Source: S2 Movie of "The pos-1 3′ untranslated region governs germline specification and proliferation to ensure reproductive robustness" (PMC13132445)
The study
POS-1 is an RNA-binding protein made from maternally supplied mRNA and needed for cell fate in the early embryo. The authors used CRISPR to remove most of the 3′UTR of the endogenous pos-1 gene and compare these worms with controls, at normal (20 ºC) and mildly stressful (25 ºC) temperature.

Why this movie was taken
It is the 25 ºC member of a pair; S1 Movie is the same comparison at 20 ºC. Top row, labelled "WT UTR (25)": embryo with GFP-tagged POS-1 and an intact 3′UTR. Bottom row, labelled "mut UTR (25)": same tag, 3′UTR deleted. Left, DIC (transmitted light); right, GFP fluorescence, shown in grey, reporting GFP::POS-1 protein. Embryos were dissected from the mother, chosen at the one-cell stage and imaged with a 63X objective at identical microscope settings. One frame every 5 min, for 90 min in total; no clock is printed. Scale bar 5 µm.

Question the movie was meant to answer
How do the amount and location of GFP::POS-1 behave over early embryonic development at 25 ºC, and does this depend on the 3′UTR?

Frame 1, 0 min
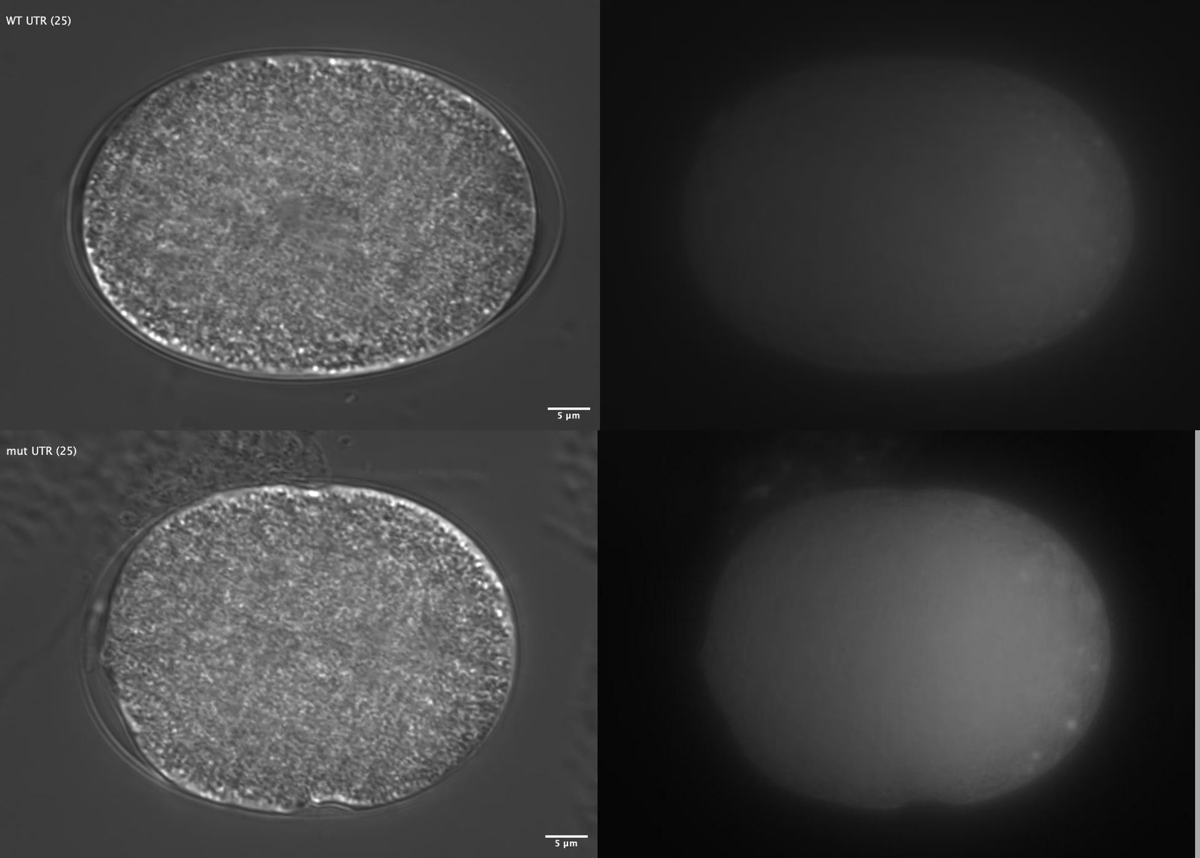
Each eggshell holds a one-cell *C. elegans* embryo living on maternal supplies, including pos-1 mRNA. POS-1 protein binds the 3′UTRs of other maternal mRNAs and controls their translation, while pos-1's own 3′UTR can regulate how much POS-1 is made. In earlier work, PAR polarity, the MEX-5/6 gradient and the kinase PLK-1 make POS-1 more mobile anteriorly (PMC9846511), so division passes most of it to the germline (P) lineage, and leftovers in somatic cells are degraded. The experiment asks whether deleting the 3′UTR changes the level, the localization or both, under mild heat stress.

Both zygotes are already polarized: GFP::POS-1 forms a cytoplasmic gradient, about twice as strong at one end, presumably the posterior. Small foci near that cortex, clearer in the mutant, are probably P granules or the POS-1-containing condensates that attach to them (PMC9686995). The mutant is nearly twice as bright at both ends, suggesting that more protein accumulated before filming; with one embryo per genotype, individual variation could contribute. The mutant's cortex is indented on opposite sides near mid-length. This is probably early cytokinesis, because the separate pronuclei that accompany a pseudocleavage furrow are not seen. The control is smooth-edged and also lacks distinct pronuclei, so it is probably slightly earlier in mitosis.

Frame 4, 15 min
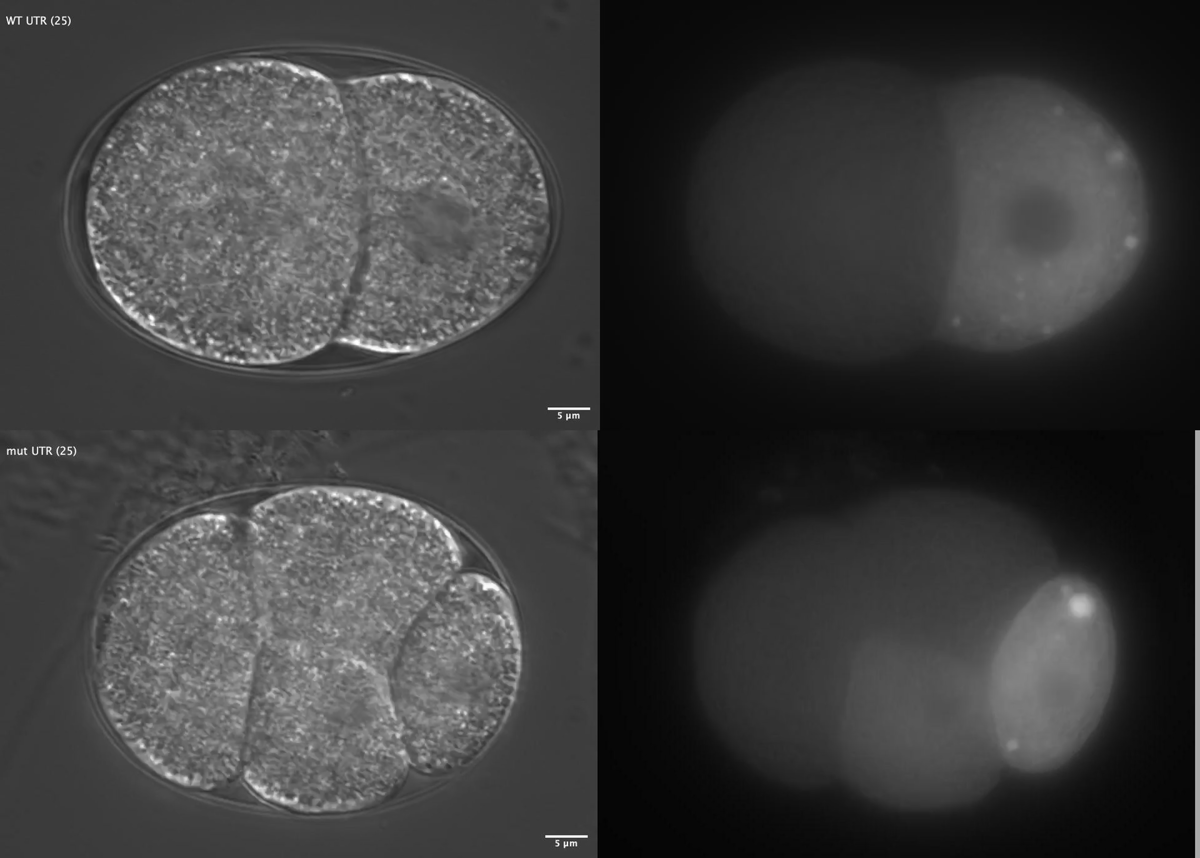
Both embryos complete the first asymmetric division, and POS-1 goes mainly to the germline precursor P1. Its shallow zygotic gradient becomes a sharp AB–P1 step, with nuclei largely excluding the protein. The mutant runs roughly 5 min ahead: it already has nuclei in both daughters at 5 min, which the control shows only at 10 min.

By 15 min the control's AB has lost its distinct nucleus, suggesting mitotic entry, while P1 lags with its nucleus intact. The mutant has reached four cells: POS-1 is strongest in P2, intermediate in its sister EMS and low in the AB daughters. P2's large focus is probably coalesced P granules with attached POS-1 condensates. Localization therefore survives without the 3′UTR.

Control P1 brightens by about a quarter from 5 to 15 min, so at roughly matched stages the genotypes' P1 levels look closer than their zygotes did. Control AB brightens a little too, so POS-1 is probably being made in both cells and not only redistributed. The mutant AB lineage instead dims. Under the same illumination this is hard to put down to bleaching alone, and it suggests that turnover outpaces synthesis there.

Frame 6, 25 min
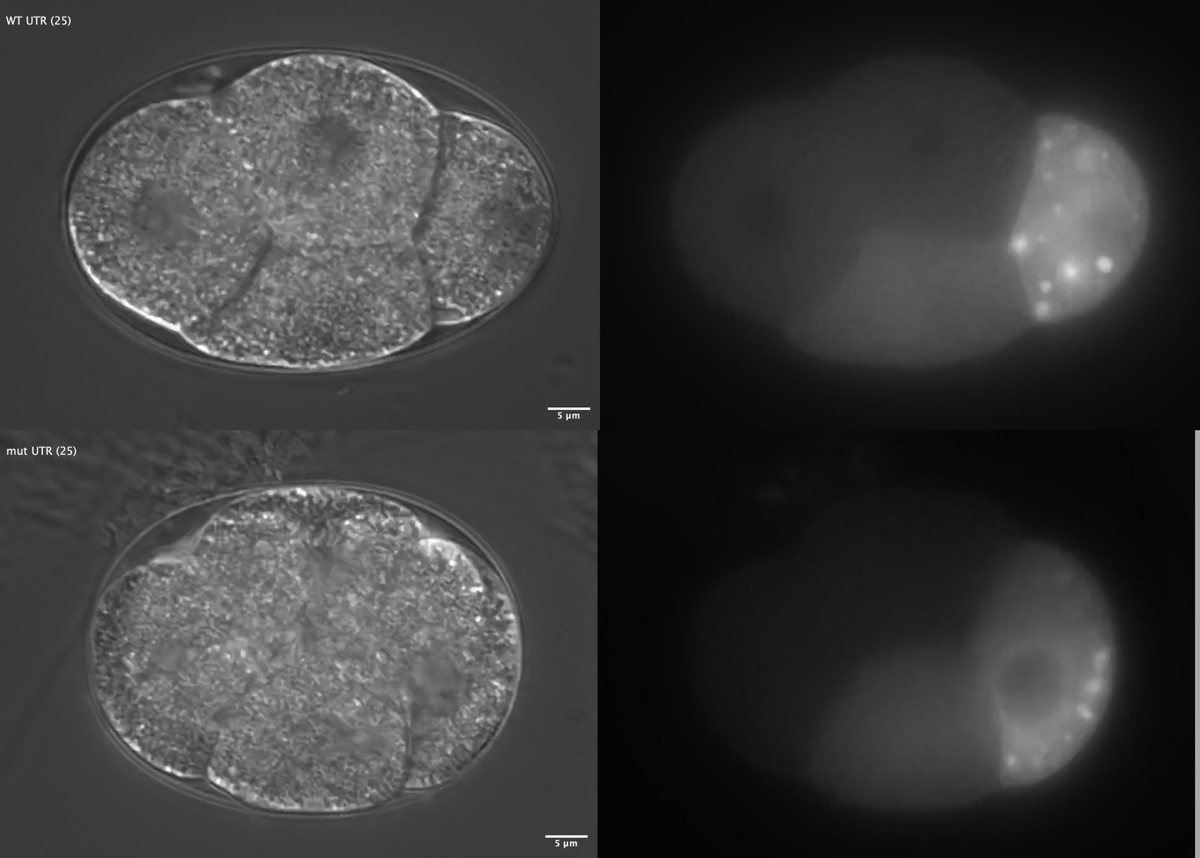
The germline lineage repeats its asymmetric division in the control. As P1 divides, POS-1 still grades smoothly across the forming EMS–P2 boundary at 20 min, with most foci toward P2. By 25 min P2 is sharply brighter, EMS is intermediate and the AB daughters are low. P2's foci are larger and brighter, consistent with P granules coalescing and recruiting POS-1. Segregation contributes to this enrichment, but the whole embryo has also gained signal since the one-cell stage, which segregation cannot do, so new POS-1 is probably being translated from inherited mRNA, as shown for PIE-1 in this lineage (PMC6288838).

The mutant is still ahead: its AB daughters, with clear nuclei at 20 min, have lost them by 25 min, suggesting mitosis. Its P2, with an intact nucleus that excludes POS-1, is already polarized for its own division: the cytoplasm and foci on one side are about twice as bright as the other. AB-lineage signal fades further, fitting the ZIF-1-dependent degradation known in somatic cells, though the focal plane has shifted.

The mutant's early excess has not persisted. Its whole-embryo signal has only fallen, and its P2 is now roughly a fifth dimmer than the control's at similar stages (mutant 20 min, control 25 min). Its localization remains intact.

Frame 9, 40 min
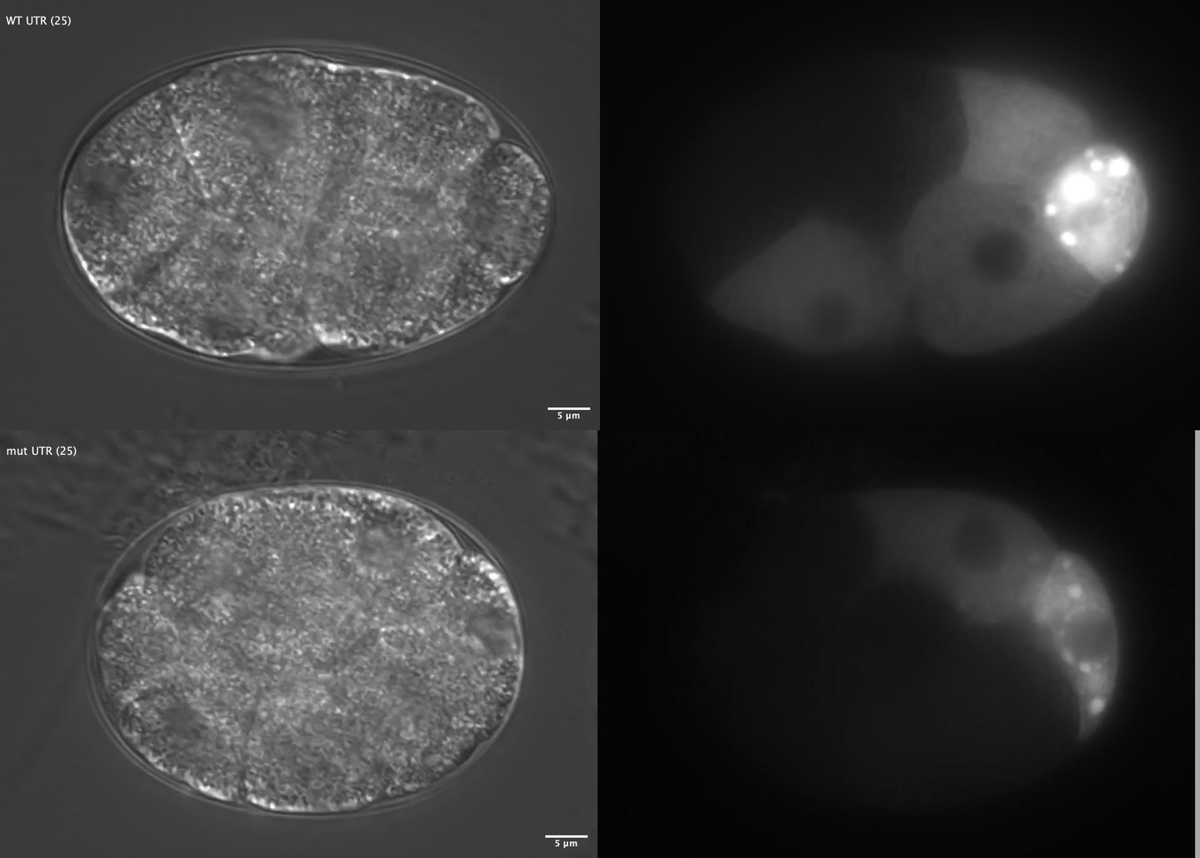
The germline in both embryos divides asymmetrically again, and POS-1 stays with the germline daughter. In control P2 at 35 min, foci ring the nucleus and cluster with the brightest cytoplasm on the side facing away from the future C cell, so P2 is polarized before it cleaves. By 40 min P3 is small, very bright and full of large foci, probably P granules with attached POS-1, while its sister C is intermediate. EMS has also divided, and its daughters MS and E are dimmer than C.

The AB descendants darken first, while P2 stays bright and P3 brightens. Uniform bleaching would not produce that, so lineage-specific turnover is more likely.

The mutant completes these divisions by about 30 min, closer to 10 than 5 min ahead. P3 retains foci and the highest signal. At that comparable stage its C and its MS/E cells hold roughly two-thirds to three-quarters of the control's level, but MS/E then fall to nearly the AB level by 35 min, though focus may contribute. Mutant P3 is only about half as bright as the control's soon after birth, and no brighter than mutant P2 was, which suggests weaker late accumulation without loss of partitioning.

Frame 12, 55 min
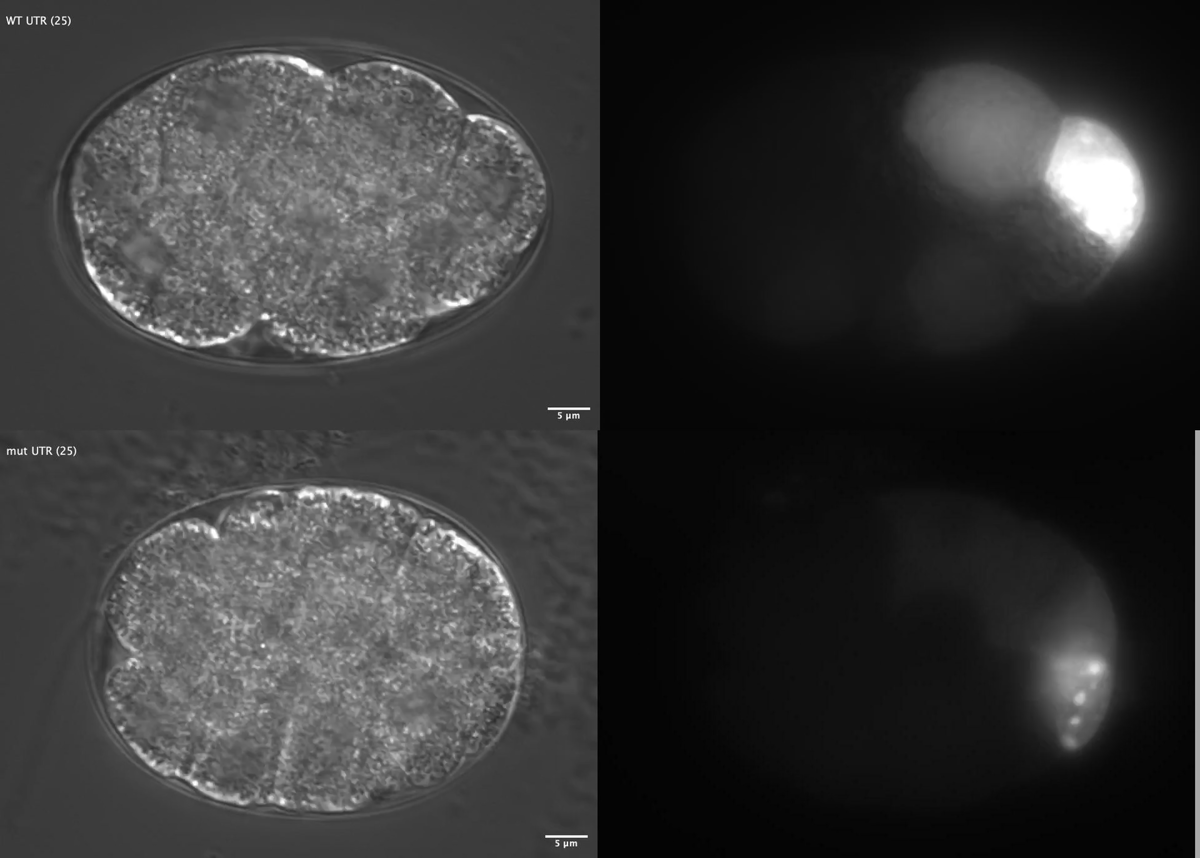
The control's germline precursor keeps accumulating POS-1 while its somatic relatives lose theirs. P3 brightens until much of it saturates, and bleaching cannot cause a rise, so continued translation of inherited pos-1 mRNA is likely, though P-granule clustering could add locally. The foci first gather beside P3's nucleus, toward its somatic neighbours. By 55 min P3 is dimmer next to C, suggesting it is polarizing for its next asymmetric division. MS and E fade to roughly half their 40 min level or less, yet stay visibly above the AB descendants, so their loss is slower than in the mutant. C stays intermediate and rounds up without a clear nucleus, probably in mitosis.

Mutant C looks similarly rounded at 45 min and has apparently divided by 50, keeping the lead near 10 min. At that matched stage mutant P3 is at most about half as bright as the control's, and saturation understates the gap. By 55 min a small foci-containing cell sits beside a fainter region, possibly P4 and D. Without the 3′UTR, germline POS-1 still localizes but its concentration stays roughly where it was in P2, consistent with weaker synthesis or mRNA stability; faster protein loss remains possible.

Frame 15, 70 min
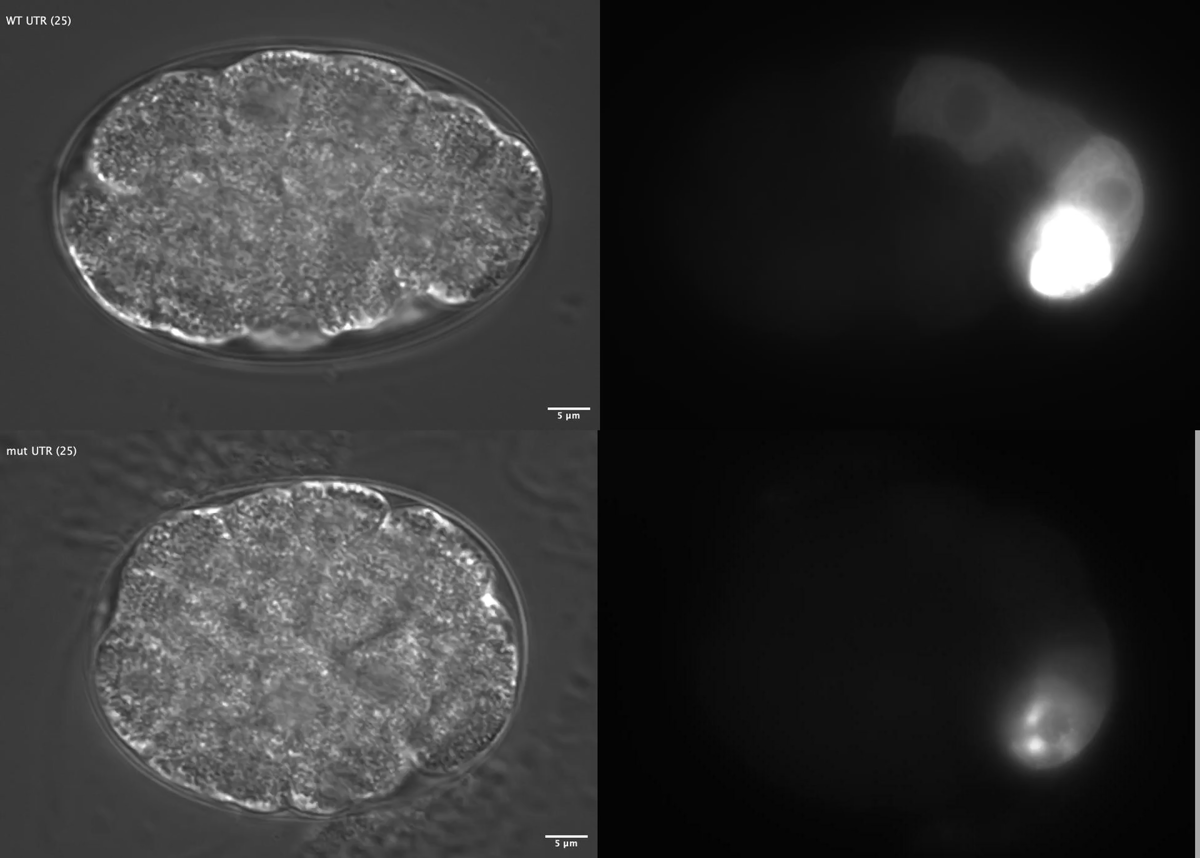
The control germline completes its last asymmetric division, yielding P4, the germline founder, and the muscle precursor D. P3 rounds up at 60 min and has divided by 65, so the dim side facing C at 55 min did predict where D would form. P4 takes nearly all the large foci, probably P granules, and saturates, while D keeps an intermediate, mostly diffuse pool excluded from its re-formed nucleus. C has also divided by 60 min; its daughters then dim and MS/E reach near background, consistent with ongoing somatic turnover.

The mutant's small foci-bearing cell, now clearly P4, remains intact with foci gathered to one side of its nucleus, and the lead stays near 10 min. Its D is faint and its C descendants are almost dark. Even unsaturated D is far dimmer than the control's, so the deficit is not a display artefact. Without the 3′UTR, POS-1 is still partitioned, but from a much smaller pool, consistent with reduced synthesis or mRNA stability, though faster protein turnover is not excluded.

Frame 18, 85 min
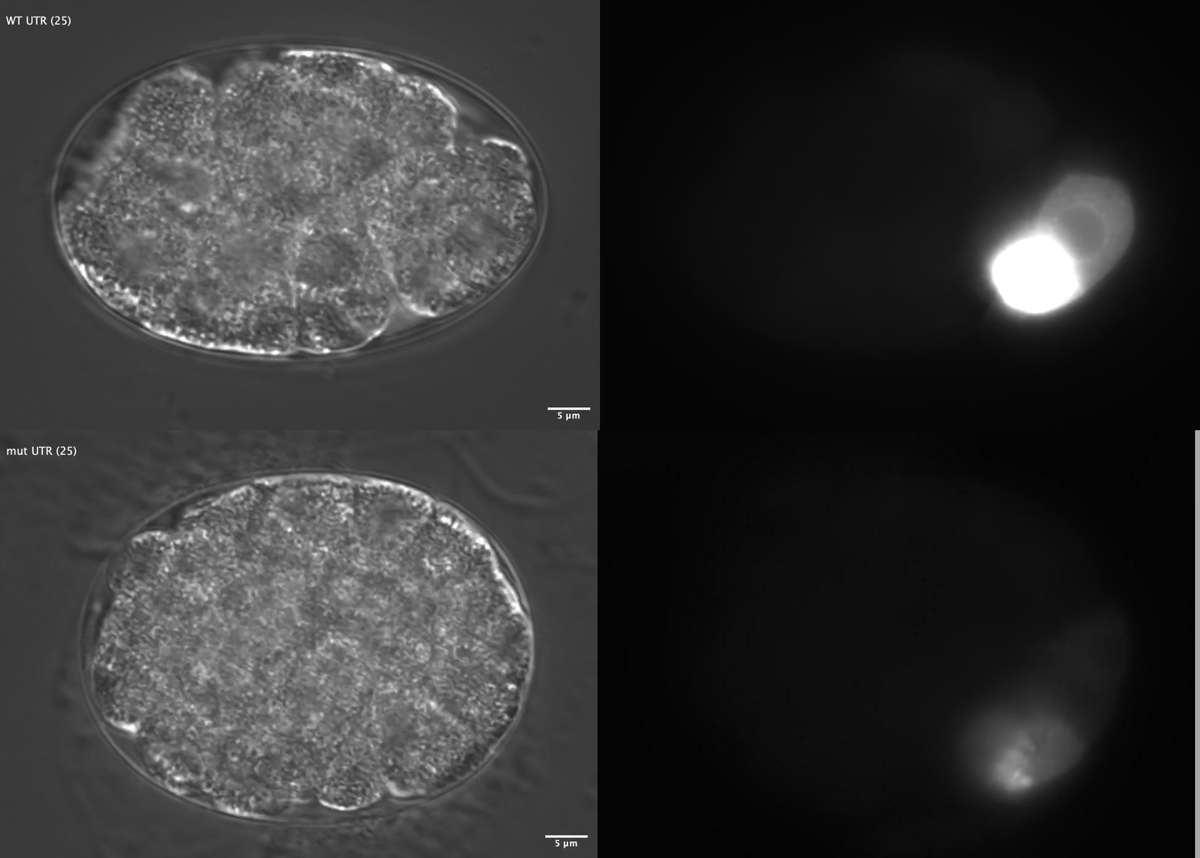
The control's germline and soma now differ almost completely in POS-1, mainly because the last somatic pools are disappearing. The C descendants lose signal steadily, roughly a quarter to a third every 5 min, and are close to the AB background by 85 min. That gradual course is consistent with ongoing ZIF-1-dependent turnover, though some of the loss may be defocus. D dims more slowly as its POS-1-excluding nucleus enlarges, indicating interphase. P4 becomes saturated across the whole cell, masking its foci; this suits continued synthesis, but clipping hides any further rise. P4 also shifts 4–5 µm anteriorly from 75 to 85 min inside a stationary eggshell, and D moves with it, perhaps during early gastrulation rearrangements.

Mutant P4 keeps perinuclear foci, clearest at 80 min; their blurring by 85 is probably a focus change. D is nearly dark, so even the 10 min lead cannot erase the deficit: mutant D at 75 min is less than half as bright as control D at 85. Neither P4 visibly divides, as expected from its known long cell cycle. The 3′UTR thus still appears more important for late POS-1 abundance than for its germline restriction.

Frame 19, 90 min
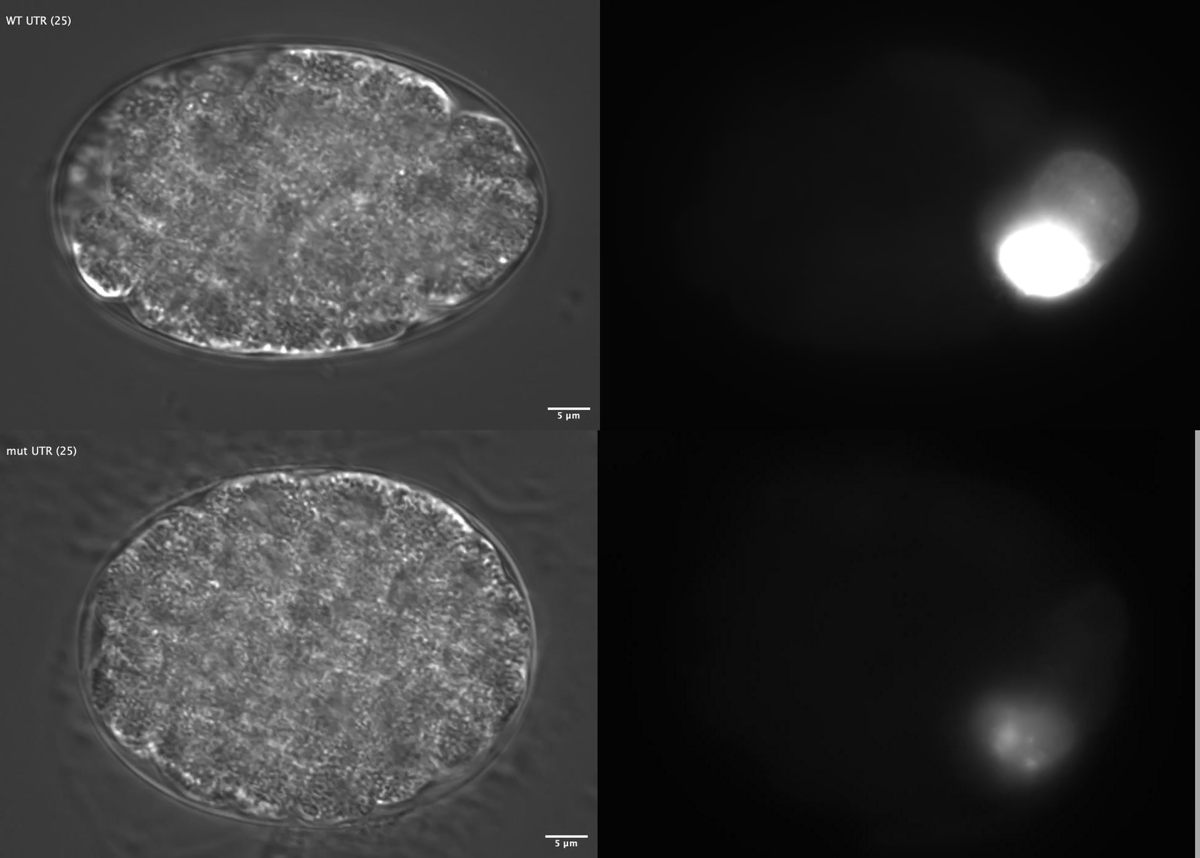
Control D may be entering mitosis: the nucleus that excluded POS-1 at 85 min is no longer distinct, and the cell is rounder with a nearly even signal. The focal plane has also shifted, so the nucleus may simply lie out of view. D's faint small foci are perhaps residual P granules or POS-1 condensates that escaped segregation into P4. P4 remains undivided and saturated, so continued accumulation can be neither seen nor excluded. It has made no further anterior move, which weakens my earlier gastrulation suggestion.

Mutant P4 is also undivided and still holds a few foci, softened by focus, beside a nearly dark D. It looks dim only against the control: its POS-1 is about as concentrated as at the posterior of the mutant zygote. Across the movie, then, the mutant germline keeps its starting level while the soma is cleared, whereas the control germline starts lower and climbs beyond the display range. The 3′UTR thus seems to support late accumulation at 25 ºC, probably through translation or mRNA stability. One embryo per genotype cannot establish this, and any temperature dependence needs the 20 ºC comparison.

